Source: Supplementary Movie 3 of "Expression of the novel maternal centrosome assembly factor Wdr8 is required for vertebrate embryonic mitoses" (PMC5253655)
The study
The authors knock out Wdr8, a WD40-repeat protein, in medaka fish (Oryzias latipes) with CRISPR-Cas9, and inject mRNAs into one-cell zygotes to study the protein during the early cleavage divisions.

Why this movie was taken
It is a control for films of zygotes expressing EYFP-tagged human WDR8. Here a Wdr8-/- zygote, lacking Wdr8 supplied by the mother, expresses EGFP alone (green), with no Wdr8 attached, from mRNA injected 10-15 min after fertilisation. The grey image appears to be transmitted light (not stated). Single panel; live confocal imaging with a 20x water objective, the embryo still in its chorion, starting at the one-cell stage and covering early cleavage. Fluorescence images are maximum projections of z-stacks with 2-3 µm steps. Stacks were taken every 37-49 s across the paper's movies; the interval between the frames of this file is not certain. No clock or scale bar is visible in the frames checked.

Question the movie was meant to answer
Where is EGFP alone found in the cells of this zygote over time, and how does the zygote divide?

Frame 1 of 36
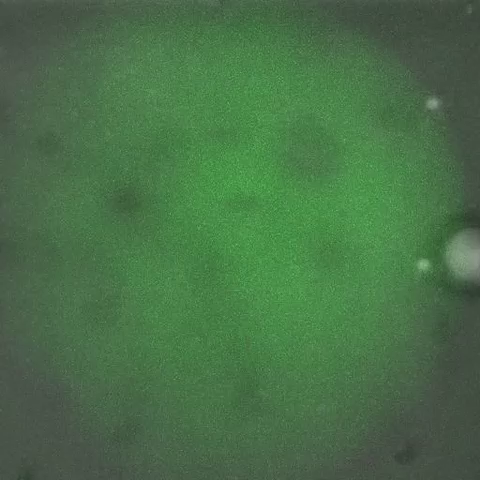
The cell is a one-cell medaka zygote, a blastodisc of cytoplasm sitting on a large yolk and apparently viewed from the animal pole. Normally, fertilisation draws cytoplasm into this disc, the sperm brings in the centrioles, and maternal proteins build centrosomes around them. These organise the microtubule asters and bipolar spindles that position each furrow. Cleavage cuts only the disc, not the yolk, in rapid, near-synchronous rounds run on maternal supplies. This zygote lacks maternal Wdr8, a protein whose relatives and partners in other systems work at centrosomes and spindle poles. EGFP alone cannot replace it, so the film tests two things: whether the fluorescent tag gathers anywhere by itself, and how the cell divides without rescue.

At this point maternal ribosomes have already translated the injected mRNA, and EGFP fills the disc as a freely diffusing protein. Its signal is broad, fading toward the margin, with no compact foci, paired poles or spindle shape. The stronger centre probably reflects deeper cytoplasm and optics rather than binding. Softly darker patches may be excluded yolk or vesicles, or shadows; none can be assigned to a nucleus. The bright round bodies at the edge are probably oil droplets. No furrow crosses the disc, so cytokinesis has not visibly begun.

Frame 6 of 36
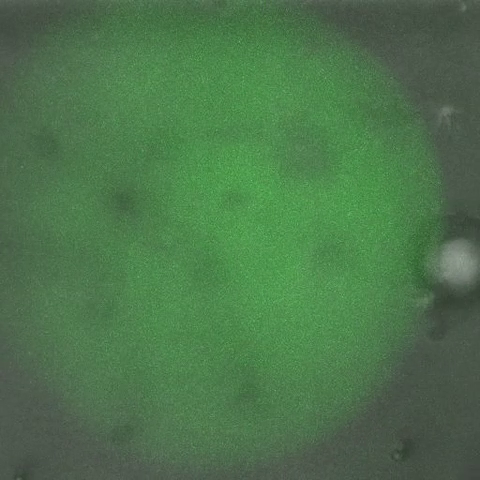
The zygote is still one cell, but its blastodisc is becoming more compact, probably ahead of first cleavage. The EGFP-filled cytoplasm now ends at a crisper, rounder margin. The edge beside the large droplet draws inward steadily while EGFP extends at the opposite margin, so either cytoplasm is moving across the disc or the egg is tilting slightly. In fish eggs, cortical actomyosin tension and cytoplasm streaming from around the yolk round up and thicken the disc; both could be acting here, though neither is labelled. The darker patches stay nearly in place. In the wild-type control, such patches belong to the same spaced array as the hairs of the overlying chorion, so they are probably its shadows and cannot show whether the egg itself shifts. The peripheral droplets move in different directions, which fits local flow or yolk-surface movement.

EGFP holds steady at the disc centre and brightens toward the lower margin and the margin opposite the droplet. That fits redistributed or thicker cytoplasm better than new EGFP everywhere. It still forms no foci, paired poles or spindle shape, as expected for a tag with no binding partner. No furrow has appeared, so the effect of lacking Wdr8 on division remains untested.

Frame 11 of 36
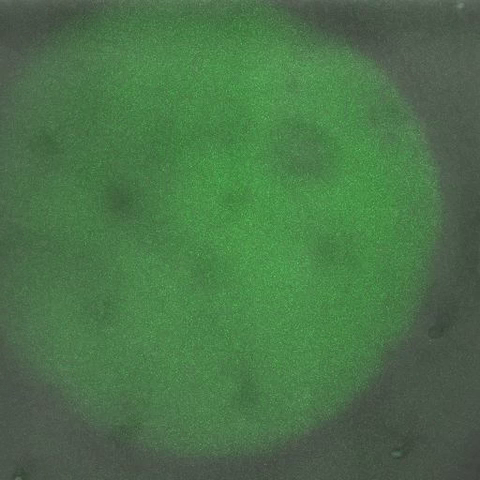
The zygote is still one cell, and its blastodisc keeps gathering into a rounder, better-bounded cap. The margin where the large droplet sat slows and then holds still. The lower margin loses its hazy skirt and tightens, while EGFP on the side opposite the droplet still spreads slightly outward and brightens. The disc is therefore filling out on one side as it rounds up elsewhere; cortical tension and cytoplasm flowing in from around the yolk remain the likely causes, with slight tilting of the egg as the alternative.

The large droplet moved away from the disc, slowly and then faster, and left the view. In medaka, oil droplets are displaced from the animal toward the vegetal pole before the first mitosis; comet-like tubulin structures form under them, but the driving force is unclear (PMC10834446). That displacement probably explains this, though rolling of the yolk surface could too.

EGFP still fills the cytoplasm without foci or a spindle shape. One rounded dark patch is clearer, but without a DNA marker it cannot be called a nucleus. No cleavage furrow is evident.

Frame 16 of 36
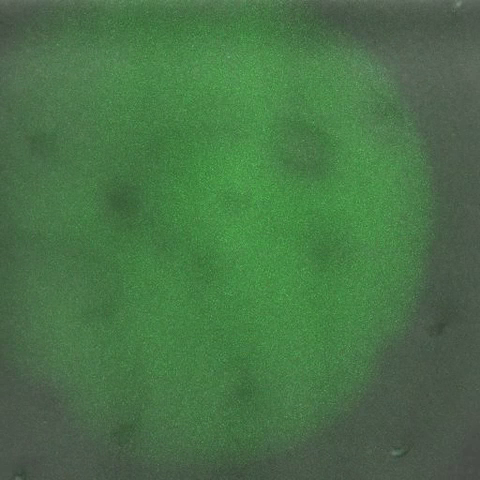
The zygote is still in the one-cell stage, and its blastodisc keeps reshaping without any cleavage furrow. The margin beside the largest round dark patch retreats slightly, mostly in the second half of the interval, and the lower margin becomes more diffuse. The disc is probably still rounding up and thickening, which would carry its edge out of the imaged planes; slight tilting or a focus change could look the same. Two faint dents now interrupt the lower margin on opposite sides. They could be the first local cortical tension, but they are too shallow to call furrows.

The dark patches hold their places while the cytoplasm moves around them, which favours shadows from the overlying chorion, whose surface bears villi and, near the animal pole, the micropyle.

EGFP remains dispersed, with no centrosome-like foci. A small dim bar near the disc centre has been there since the film began and hardly moves, so it is not a spindle forming now. How this zygote divides without Wdr8 remains open.

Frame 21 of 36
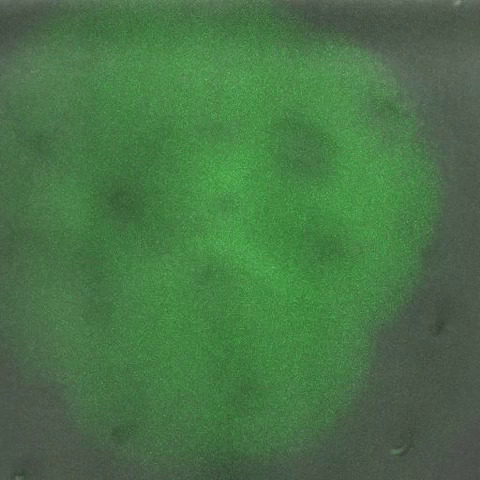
The zygote is probably entering its first cytokinesis, and the disc is reorganising into lobes instead of simply rounding up. Its margin bulges outward beside the largest round dark patch while the neighbouring lower margin draws in, making a notch that becomes clear only late in the interval. EGFP also resolves gradually into a bent, brighter band from the disc centre, one arm of which points toward that notch, so the two changes probably belong together.

EGFP has no known binding site there, so the band more likely marks thicker or organelle-poor cytoplasm. In other large embryos, furrows form in the zones where neighbouring microtubule asters meet, which could also clear organelles. A fainter branch and other shallow margin indentations hint at more than two domains, as extra spindle poles would produce, but neither microtubules nor centrosomes are labelled, and separate cells are not yet visible.

The bulging margin reverses the retreat I noted earlier, so steady rounding no longer explains the shape.

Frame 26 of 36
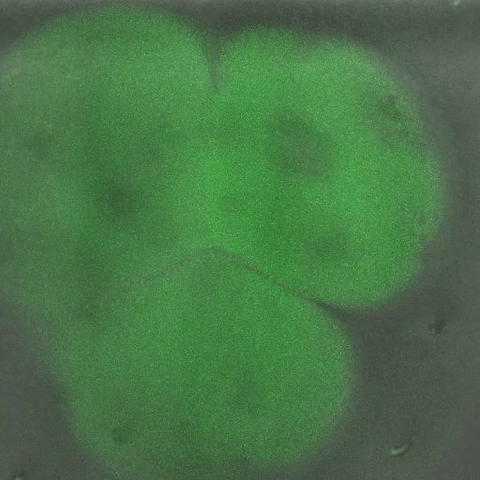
The zygote is now cutting itself into three lobes in what appears to be one cleavage round, where a normal medaka zygote makes a single furrow and two equal cells. The first notch deepens quickly, and its furrow then appears as a dark line along the earlier EGFP band, arching across the disc centre toward the far side, where it fades. A second furrow starts later from the opposite margin and opens abruptly into a cleft. It stops short of the arch, but a strengthening EGFP ridge spans the gap, so a third furrow path seems marked out to meet the other two near the centre. The two lobes on either side are not yet visibly separated.

This supports the band as a furrow-forming zone. The wild-type control, filmed the same way, shows one straight band and one furrow along it, so it is the branching that is abnormal. Probably more than two asters are present, each neighbouring pair sending furrow signals to the actomyosin cortex; in other embryos this can happen even without chromosomes between asters. The extra asters could reflect fragmented or surplus centrosomes, or an earlier failed division, though I saw no furrow regress.

EGFP stays diffuse in all three lobes, so the tag neither localises nor prevents abnormal cleavage.

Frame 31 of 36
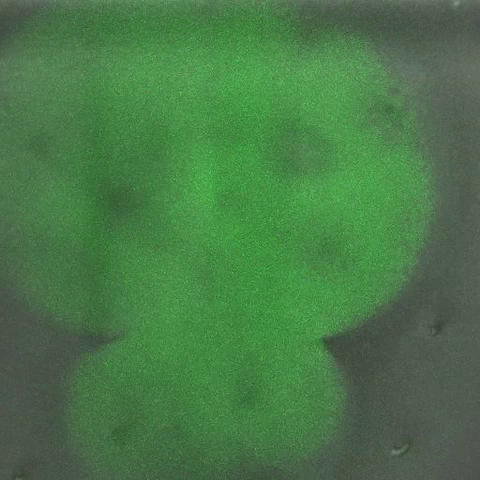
The lobes now relax and press together, and the three-lobed zygote comes to look like two domains joined by a broad waist. The cleft between the two upper lobes is the first to go, vanishing abruptly as the margin swells out over it. The arched furrow flattens toward the lower lobe, then its dark line fades, while the notch at its older end stays open. Later a notch forms at the opposite margin, roughly where the arch was heading, and deepens over about three frames, so cortical constriction continues there while the upper cleft closes.

This need not be failed cytokinesis. In the wild-type control the single furrow between the first two cells also loses its visible line between divisions, as the cells flatten together, and the line returns during the next round. Genuine regression, from too little new membrane or no stable midzone between asters, could look the same here; EGFP fills both sides, so its continuity cannot prove fusion. Whether the three lobes were truly cut apart is therefore open.

EGFP remains diffuse, with no centrosome-like foci. The dark patches barely move despite this reshaping, strengthening the case for shadows from the chorion.

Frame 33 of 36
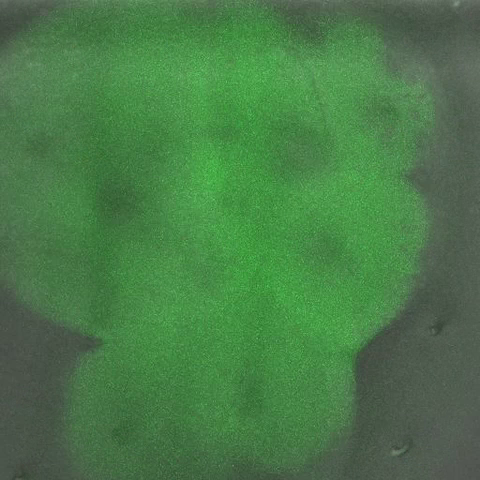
The embryo is probably starting another round of cortical furrowing while the older waist relaxes. Both waist notches slide steadily outward, widening the waist by about a fifth, so the constriction I described as continuing has now reversed. Either that furrow is regressing or the cells on its two sides are flattening against each other, as blastomeres often do between divisions; without a membrane marker these cannot be separated.

Meanwhile the smooth margin of the upper domain breaks into several bulges. A shallow dent on the side deepens into a sharp notch by the end, the indentations nearer the top become more pronounced, and a faint dark line, possibly new furrow membrane, appears inside. Several sites indenting together suggest more than two asters are again signalling to the cortex. The side notch and this line lie well away from the lost cleft, so they are not simply its reopening.

EGFP again resolves into brighter bands, as it did before the first furrows: some branch near the waist, and a short streak lies along the path of the lost cleft, which may be due to furrow again. The bands probably mark thicker or organelle-poor cytoplasm; no centrosome-like foci form.

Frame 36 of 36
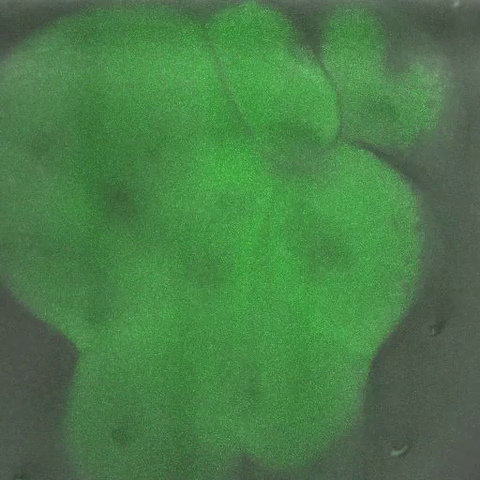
The embryo is now cutting itself into unequal pieces through a second burst of furrowing. The faint line I noted sharpens first, into a curved furrow, while the side notch lengthens into a cleft that meets its inner end, nearly isolating a small outer lobe that is itself indented. A second, roughly parallel line then appears further inside and lengthens, setting off an elongated lobe whose base still looks open. It starts where the cleft between the two upper lobes was lost, so it is probably that earlier boundary becoming visible again, or a furrow re-forming on its site. In the lower domain, an older shallow dent at the far margin deepens into a notch, so both domains are contracting at about the same time.

Furrow placement is clearly disordered; whether its timing is normal cannot be judged without frame times. Unequal blastomeres alone would not show this, because many healthy medaka embryos divide unevenly at the second cleavage (PMC3131289). Several furrows from one domain, after a three-lobed first cleavage, do. Supernumerary asters remain the likeliest cause, though none is visible. The old waist keeps widening, so fusion and flattening there stay unresolved.

EGFP fills every lobe without centrosome-like foci, and the disordered cleavage fits a tag that cannot replace Wdr8.

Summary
A medaka zygote normally gathers cytoplasm into a disc on the yolk, and centrosome-organised asters then place one furrow per cell per round. In this embryo without maternal Wdr8, the early part of that programme appears to run: from frames 1 to 11 the disc becomes rounder and better bounded. By frame 21 its margin notches and EGFP outlines a bent band. Around frame 26 two furrows begin to carve three lobes in apparently one round, and an EGFP ridge links them. By frame 31 the lobes relax into two domains joined by a waist, which then widens by about a third. From about frame 32 a second burst of furrowing starts, and by frame 36 it has cut unequal lobes from the upper domain while a dent in the lower one deepens. Cortical contraction therefore works without maternal Wdr8, but furrow placement is disordered. Surplus or fragmented asters probably explain this, though none is visible. Times are frame numbers only. The bursts lie about 11-12 frames apart. In the control films a full round takes about 16-20 frames, and other work puts the first medaka cycle near 36 min (PMC10834446), so these files probably skip stacks. The two bursts are then probably successive rounds, but whether the cycle is shortened here cannot be judged.

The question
The movie answers the localisation part fairly clearly at this resolution. EGFP alone stays spread through the cytoplasm from frame 1 to frame 36, before and during furrowing, with no centrosome-like foci, paired poles or spindle shape. It behaves this way in the wild-type control too, whereas tagged WDR8 in the rescued zygote forms obvious dots. The brighter EGFP bands (frames 21 and 33) are broad and probably reflect cytoplasm thickness or organelle content. Faint or brief foci could be lost in the projected haze.

The division part is answered partly. Frames 21, 26 and 36 show abnormal, multi-lobed cleavage, while the wild-type and rescued zygotes each make one first furrow; this is consistent with EGFP failing to replace Wdr8. Without membrane, DNA or microtubule markers, completed divisions, cell number and cause remain unknown. This single embryo cannot by itself attribute the defect to Wdr8 loss.

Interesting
First, EGFP forms brighter bands before furrows appear (frames 21 and 33), and one band foreshadows the first furrow's path. The wild-type control shows the same with a single straight band, so the band is a normal step and its branching is the defect. In the rescued zygote a similar band lies between the two separated pairs of WDR8 dots, which fits asters clearing organelles or yolk from their meeting zone. I am fairly sure of the link and unsure of the cause. Imaging EGFP with microtubule and organelle markers, in single optical sections, would test it.

Second, early furrows seem to disappear and the waist widens (frames 26 to 36). This could be failed cytokinesis, which would leave extra centrosomes for later rounds, or flattening of separate cells against each other. The wild-type furrow also fades between divisions and returns, and here a line reappears by frame 36 where the upper cleft was lost, so I lean toward flattening for that cleft. The waist stays unresolved. A membrane marker, or photoactivating a dye in one lobe to see whether it spreads, would decide.

Third, several furrows and notches form or deepen together in frames 32 to 36, in both domains. The cell-cycle signal may stay synchronous while spatial control fails. I am moderately sure of the near-synchrony, since the lower dent is older, and unsure of the mechanism. Labelled histone and centrosomes, with a cell-cycle reporter and known frame times, would test it.

